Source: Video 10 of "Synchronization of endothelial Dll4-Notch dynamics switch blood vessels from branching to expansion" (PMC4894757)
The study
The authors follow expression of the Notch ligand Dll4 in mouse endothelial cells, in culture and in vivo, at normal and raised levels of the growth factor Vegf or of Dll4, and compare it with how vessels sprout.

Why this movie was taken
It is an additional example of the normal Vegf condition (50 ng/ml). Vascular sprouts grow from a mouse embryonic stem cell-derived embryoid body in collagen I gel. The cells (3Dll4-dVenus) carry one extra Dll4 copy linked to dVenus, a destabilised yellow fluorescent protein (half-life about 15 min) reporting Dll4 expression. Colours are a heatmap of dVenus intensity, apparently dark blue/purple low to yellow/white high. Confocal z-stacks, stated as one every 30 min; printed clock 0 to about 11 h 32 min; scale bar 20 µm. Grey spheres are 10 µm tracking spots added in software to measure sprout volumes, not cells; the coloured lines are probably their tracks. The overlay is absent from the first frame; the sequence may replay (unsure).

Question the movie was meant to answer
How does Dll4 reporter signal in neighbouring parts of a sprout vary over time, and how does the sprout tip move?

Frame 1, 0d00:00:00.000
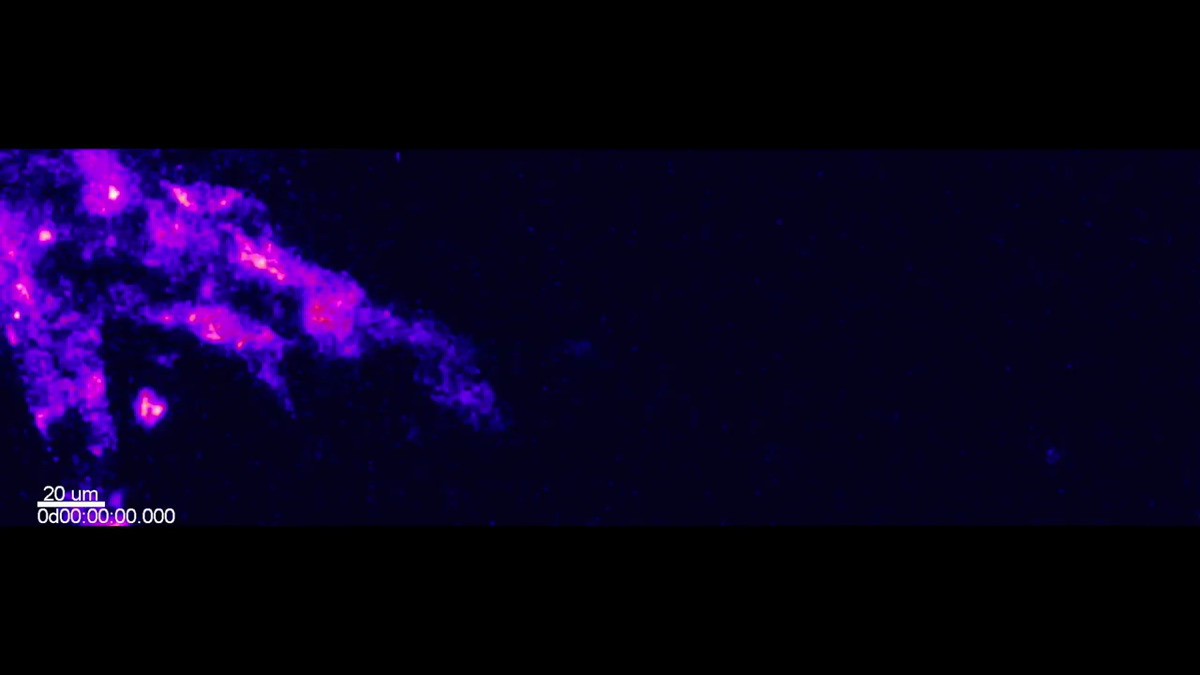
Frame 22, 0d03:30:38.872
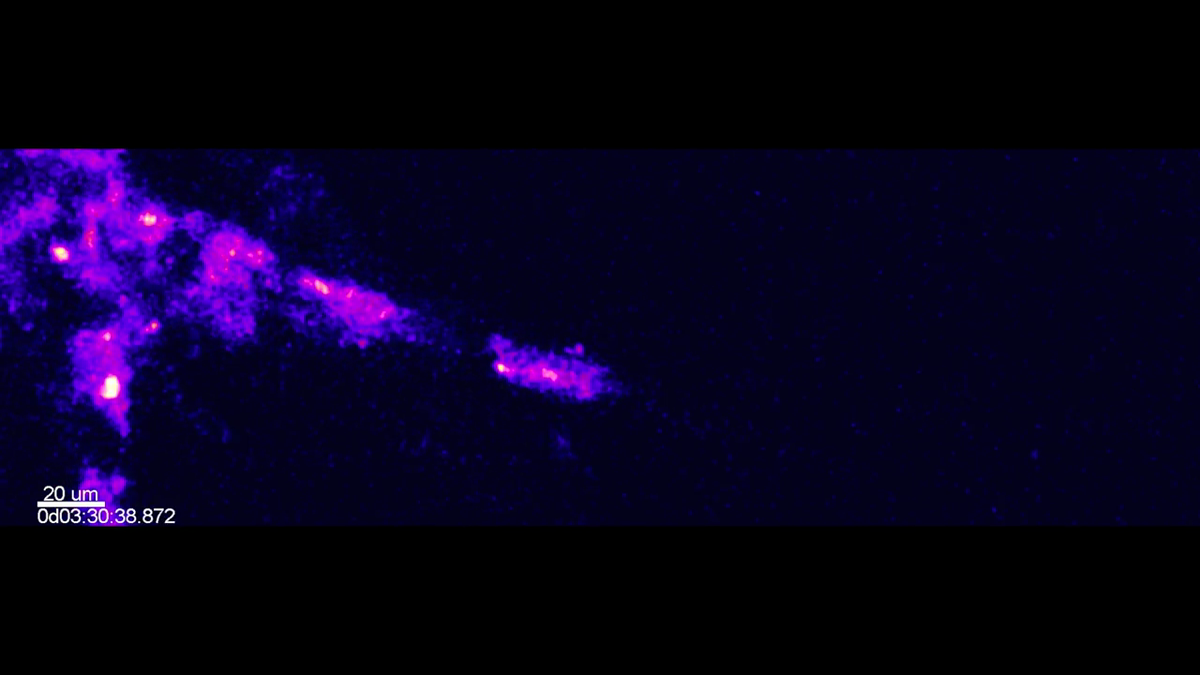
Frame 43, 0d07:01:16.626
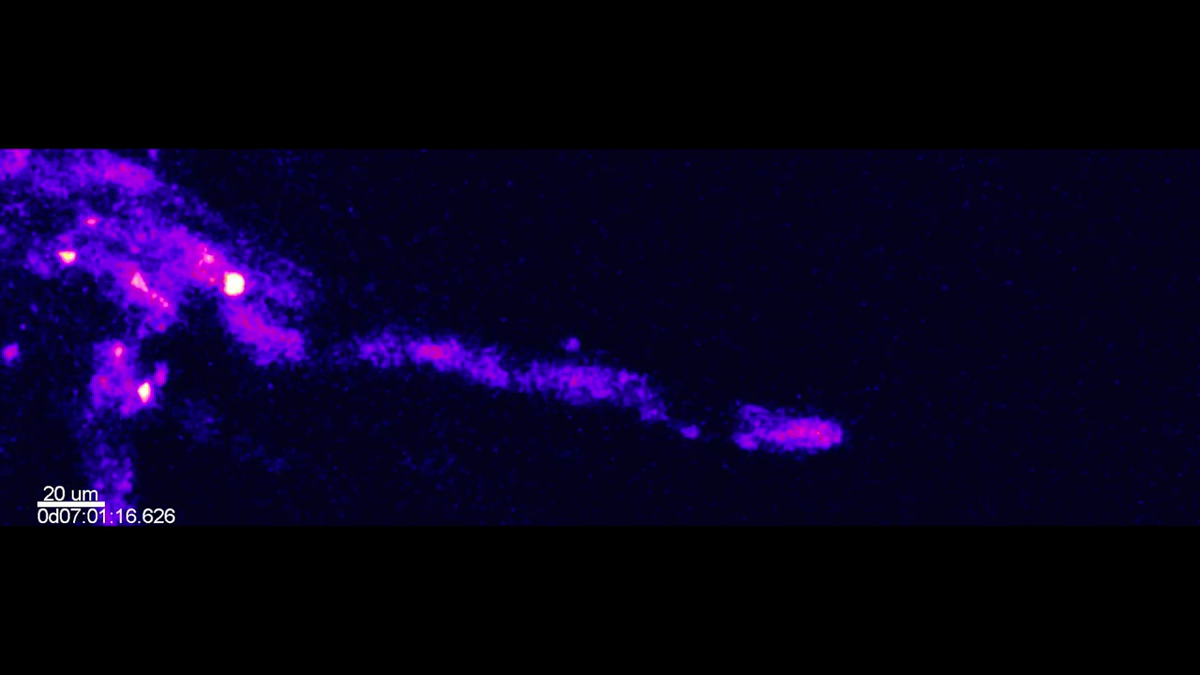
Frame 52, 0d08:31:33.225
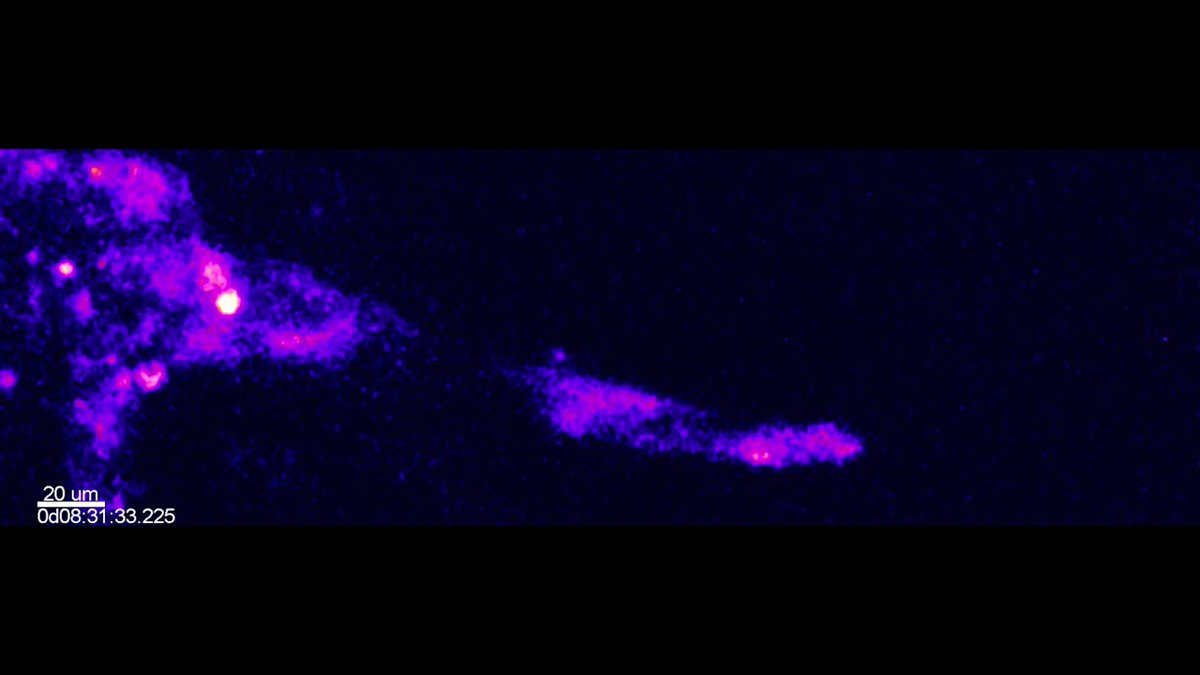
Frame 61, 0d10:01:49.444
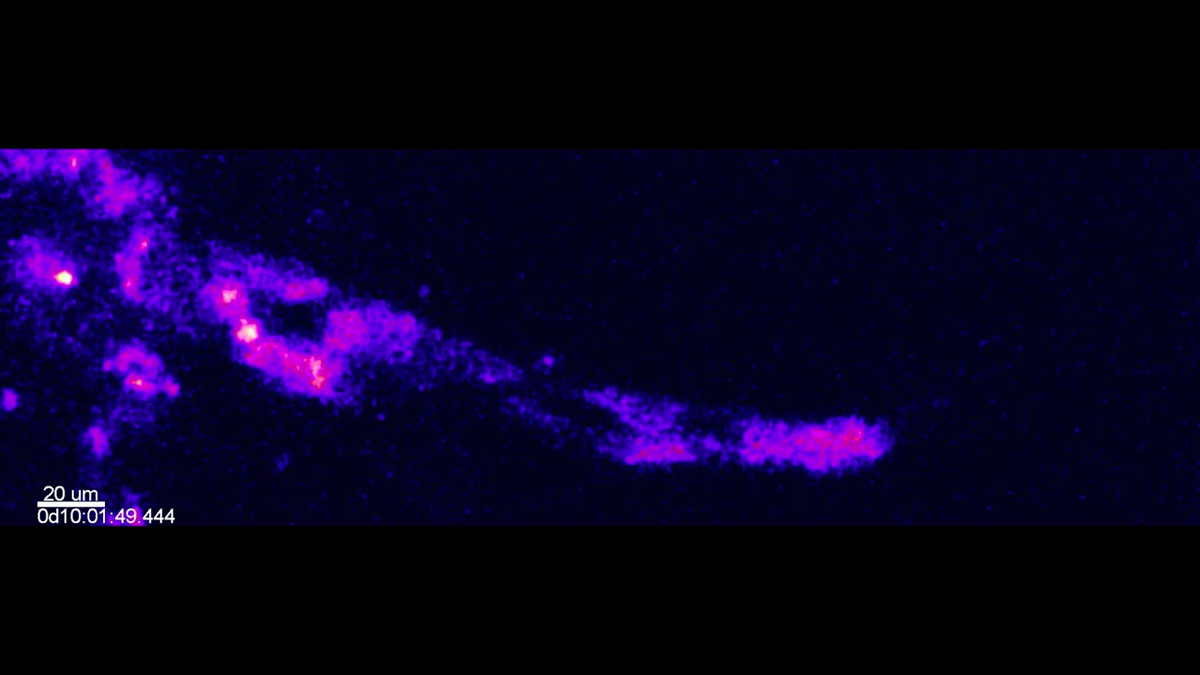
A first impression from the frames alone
A faint reporter-positive patch lies in the gel before the sprout arrives, and the surviving tip prong heads to it. Seen: at time zero a faint patch lies roughly 30 µm beyond the dim tip and off its axis. By 1 h the prong nearer it points at it while the other prong fades. By 2 h the front reaches it. The sprout then passes alongside, and a spot at nearly the same place persists to about 11 h 32. The notes treat this spot only as a stationary reference. Established: dVenus has a half-life of about 15 min, so hours of signal need continued synthesis or a non-reporter source. Inference: it could be a remnant of an earlier filopodium or cell, a small pioneer cell, or autofluorescent debris on a collagen fibre the tip followed. If real, it may have set which prong won, independently of Dll4. One example could be chance.

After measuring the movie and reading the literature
A lasting speck that the sprout grows past
In one movie a small glowing speck sits in the gel before a growing blood-vessel sprout gets there and stays visible for about 12 hours, but the sprout grows past it rather than to it, and in the one comparable fork in a second movie the branch that reached such a speck drew back.

The tests that would settle guidance could not be run: these are projections, with no collagen channel, no spectral check of the patch and few forks. What could be tested mostly went against it.

The speck is real. At time zero a faint patch lies about 32 µm ahead of the sprout tip, more than 30 background standard deviations bright, and appears again in separately encoded replays. A spot is found there at every half-hour step to about 12 h. Before the sprout arrives no measurable signal joins the two. Of two prongs the nearer survives, while the other dims about tenfold by 3-4 h.

The surviving prong points 12-19° below horizontal, the axis the sprout later follows (14°); the speck lies at 0-6°. The tip passes with its ridge about 7 µm away in projection.

Long-lived spots also lie in the gel in 3 of 5 other movies. Counting this one, 0 of 5 sprout-and-spot pairings show a sprout reaching a spot and keeping that course. Two forks stand beside a spot, and the nearer prong won in 1 of 2. In Video 11 the late, faint prong that reaches the spot (by eye) draws back, while the older prong to the side becomes the advancing cell body. In Video 6 the lead cell moves away from the spot ahead, ending about 47 µm from it; in Video 7 the sprout does not turn to its spots. One case goes the other way: the main Video 11 sprout bends towards a bright spot at the field edge, stops about 13 µm short and backs off.

The speck moves about 15 µm back and then forward as following cells pass, and the Video 11 spot shifts a similar distance around contact. Inference: traction, as for seeded beads in PMC4763258, where tip cells also change heading by retracting one protrusion and keeping another, and PMC6946139.

Its identity is untested. A 15 min half-life and spectral unmixing fit continued synthesis or poorly rejected debris. It brightens two- to threefold around contact and looks joined to the cell's rear at 3-5 h, but a sprout-free spot varied more.

The parts of the paper read, and Fig 4 with both supplements, say nothing of such spots. Guidance by dying cells has been reported (PMC13026904); it is not shown here. Best reading: a particle beside the path, about 70%.

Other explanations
1. The patch guided prong choice (chemical cue or fibre marker): about 8%. For: present before the prong; nearer prong won; Video 11 main sprout bends towards its edge spot, without reaching it. Against: passes about 7 µm off, bearing fits the sprout axis, Video 11 fork goes the other way, Video 6 lead cell turns away, Video 7 sprout does not turn (by eye only).
2. Living reporter-positive cell or fragment still making dVenus: about 12%. For: 15 min half-life as the paper states, spectral unmixing, brightening. Against: only about 9x4 µm at first and about 4 µm later, no migration of its own shown; similar spots elsewhere last 16-17 h, though none of those could be identified either.
3. Early patch and later spot are different objects (e.g. a retraction-fibre remnant left near the patch): about 15%, overlapping with the others. For: shape change, brightening, link to the cell's rear at 3-5 h. Against: a spot is found at each 0.5 h step with no step over about 20 px up to 12 h.
4. Noise, compression or overlay artefact: under 2%. Above 30 SD, seen again in separately encoded replays.
5. Fibre contact guidance with the particle on the fibre: cannot be tested, no collagen channel; the authors assume sprouts migrate along fibres.

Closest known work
PMC4763258 (opened, passages), nearest: endothelial sprouts in collagen with beads; the tip cell changes heading as one lamellipodium branch retracts and another protrudes, and beads are pulled or pushed. Same: one of two prongs lost; nearby particle displaced. Differs: seeded beads, no Dll4 reporter. What is left as new is only the single example of a reporter-channel speck beside a fork.
PMC6946139 (opened, passages): bead displacement around sprouts reports matrix deformation.
PMC13026904 (opened, passages): apoptotic endothelial cells reported to attract endothelial cells and guide sprouting. This is the guidance reading, with added apoptotic cells; these movies do not establish it.
PMC3496552 (abstract only): tip-cell microvesicles near filopodia. PMC8484481 (abstract only): collagen fibres guide capillary regrowth. PMC11473597 (abstract only): migrasomes on retraction fibres.

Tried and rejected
Checked replay structure and re-measured the patch in replays. First spot tracking in other movies used poor starting points; repeated. Video 7 tracks later run into sprouts or empty gel, so only earlier parts were used. Rejected brightening on contact as proof of reporter synthesis, because a sprout-free spot varies over a larger range. Looked for a bridge before contact: none. On re-check, measured whether other sprouts move to spots: Video 6 does not; the Video 11 main sprout bends towards one and backs off, which counts against my reading. In the Video 11 fork the faint prong is below the segmentation threshold next to the spot, so the contact is read by eye. Absolute intensity and depth could not be measured.

